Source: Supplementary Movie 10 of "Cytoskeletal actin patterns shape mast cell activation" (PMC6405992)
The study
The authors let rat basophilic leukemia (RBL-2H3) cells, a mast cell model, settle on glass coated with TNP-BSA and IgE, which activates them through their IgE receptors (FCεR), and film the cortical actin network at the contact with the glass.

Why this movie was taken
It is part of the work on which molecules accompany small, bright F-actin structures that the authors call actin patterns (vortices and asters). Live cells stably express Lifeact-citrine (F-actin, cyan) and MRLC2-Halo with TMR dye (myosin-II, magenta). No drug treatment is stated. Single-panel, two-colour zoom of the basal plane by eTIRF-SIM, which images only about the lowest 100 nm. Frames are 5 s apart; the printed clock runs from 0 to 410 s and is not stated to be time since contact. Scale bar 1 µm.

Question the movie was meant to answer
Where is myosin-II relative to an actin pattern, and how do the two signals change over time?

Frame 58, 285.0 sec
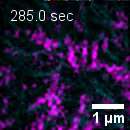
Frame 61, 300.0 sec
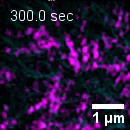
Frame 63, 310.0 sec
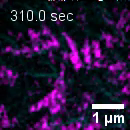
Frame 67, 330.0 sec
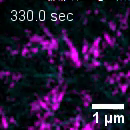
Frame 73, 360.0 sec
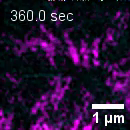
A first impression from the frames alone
Three myosin-II stripes keep 0.3-0.4 µm spacing while each stripe keeps changing. Frames: from 280 s three MRLC2 stripes stand beside each other. Single stripes break into puncta, lean or touch, then separate again by 395 s at much the same spacing. Established: a minifilament is about 0.3 µm long with heads at both ends, and registered myosin stacks occur in other cells. Inference: an order that outlasts its parts suggests exchange within a stack. This is unexpected at the site of a lost actin pattern in a mast cell.

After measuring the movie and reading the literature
Three parallel myosin bars keep a steady spacing
At one site in one activated mast cell, three parallel bars of the motor protein myosin-II stayed about 0.35 micrometres apart for two minutes; this may be a small myosin stack like those known in other cells, but chance alignment in a crowded field is not excluded.

After an actin aster disappears from the contact of one mast cell, myosin-II fills the site. The question was whether three stripes stand there at fixed spacing while each changes, and whether that means exchange within a stack.

The stripes are real. Three main peaks are present in 27 of 27 frames from 56 to 82. Their gaps are 362±42 and 343±28 nm and lengths 0.8-0.9 µm; the left stripe leans 17°, so its gap varies from 409 to 337 nm along its height. They form late: two broad masses approach, and the third line is resolved at about 255-280 s.

The interpretation is weaker. First, the sideways order correlates 0.63 after 100 s while texture along the left and middle stripes is lost; the right keeps 0.55. But 66 other bars in the cell lose their texture equally (median 0.09) and keep their place (0.57). Persistence with changing texture is thus ordinary here, and exchange remains untested. Second, persistent triples are no commoner than in a shuffled field: 4 hits, 2 of them this array, against 4.7±2.1 (p=0.71). Shorter late windows give 11 against 5.7±2.2 and 11 against 6.9±2.4 (p=0.02 and 0.05, uncorrected). Chance alignment is therefore a serious rival (25%).

A small stack of filaments seen by their heads still leads (45%). A single filament's head spacing in B cells is 304±32 nm, and stacks are known elsewhere, although not seen in cortical stress fibres of U2OS cells. In frames 67-80 the faint actin crosses the stripes, against the direction colour leakage would favour; but in frames 57-66 it shows almost no preference, 14% of random boxes look similar, and bars across the cell lie weakly along actin. Three decorated parallel strands remain possible (25%), since actin there ran nearly parallel earlier. SIM side-lobes are unlikely (5%), though actin bars do show a hump near 400 nm.

All three myosin movies are one cell, so n is 1. Fig. 3k seems to show this event but ends at 100 s; Supplementary Fig. 8C shows another cell, too coarsely to test; the text passages read mention no stripes. What is left as new is one array at one vanished actin pattern. Missing tests: head and tail labels, single-molecule dwell times, brighter actin labelling, and more cells.

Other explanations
(1) Chance alignment of bars in a dense field, about 25%. For: persistent triples equal the null; array picked by eye, n=1. Against: short-window excess (p=0.02, 0.05) and the stricter search (2 hits against 0.3±0.5, p=0.025, both on this array), none corrected. (2) Three parallel actin strands, each decorated with myosin, about 25%. For: in f15-48 actin in the box was nearly parallel to the later stripes (cos2 about +0.27); the right mass began on a near-vertical aster arm; 423 early, 563 mid and 791 late bar measurements (not independent; same cell) are weakly parallel to actin, 0.15, 0.10, 0.09. Against: no three matching strands when stripes are sharp, but Lifeact is dim. (3) SIM side-lobes, about 5%. For: early actin bars also show a hump near 400 nm. Against: early myosin bars and round puncta do not; stripes are of similar brightness with different tilt. Separately, change along a stripe may be noise, tilt, sliding or blur rather than exchange.

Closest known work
Nearest opened: PMC9142150, TIRF-SIM of B-cell synapses: myosin-2A filaments as puncta pairs 304±32 nm apart (n=230, 12 cells) that expand into clusters and align with actin arcs. Same: immune contact, head-end label, spacing, clusters. Different: arcs, not the site of a lost aster; no three-line array in the passages read. Left as new: one such array at a vanished actin pattern in one RBL cell. Also opened: PMC7365473, splitting, concatenation and stacking of roughly 300 nm filaments, cited from others; PMC7109629, stacks and myosin-18B in stress fibres; PMC7877910, U2OS cortical stress fibres where stacks were NOT apparent, which speaks against expecting them in a cortex. Tried, not in the open collection: PMC5308804, PMC5003426, PMC6731391, PMC6347125, the primary papers on stacks, so a closer match may exist. PMC5316839, abstract only: Arp2/3-driven actin vortices and asters in HeLa.

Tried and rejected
Special persistence of the array: rejected, since 66 other late bars match it. Array as one of many persistent stacks: not supported (4 against 4.7±2.1). First triple search as proof of uniqueness: rejected, low recall. Sideways hump as proof of stacks: rejected, since actin bars show one too and one-sided flank counts are near chance (p 0.05 and 0.40 late, 0.06 averaged). Single green frames for actin: unreliable, compression leakage; replaced by two estimates and the parent movie. Shifted-position actin control was undefined in several rows; only defined rows were used. Simulated rods are a rough match only.

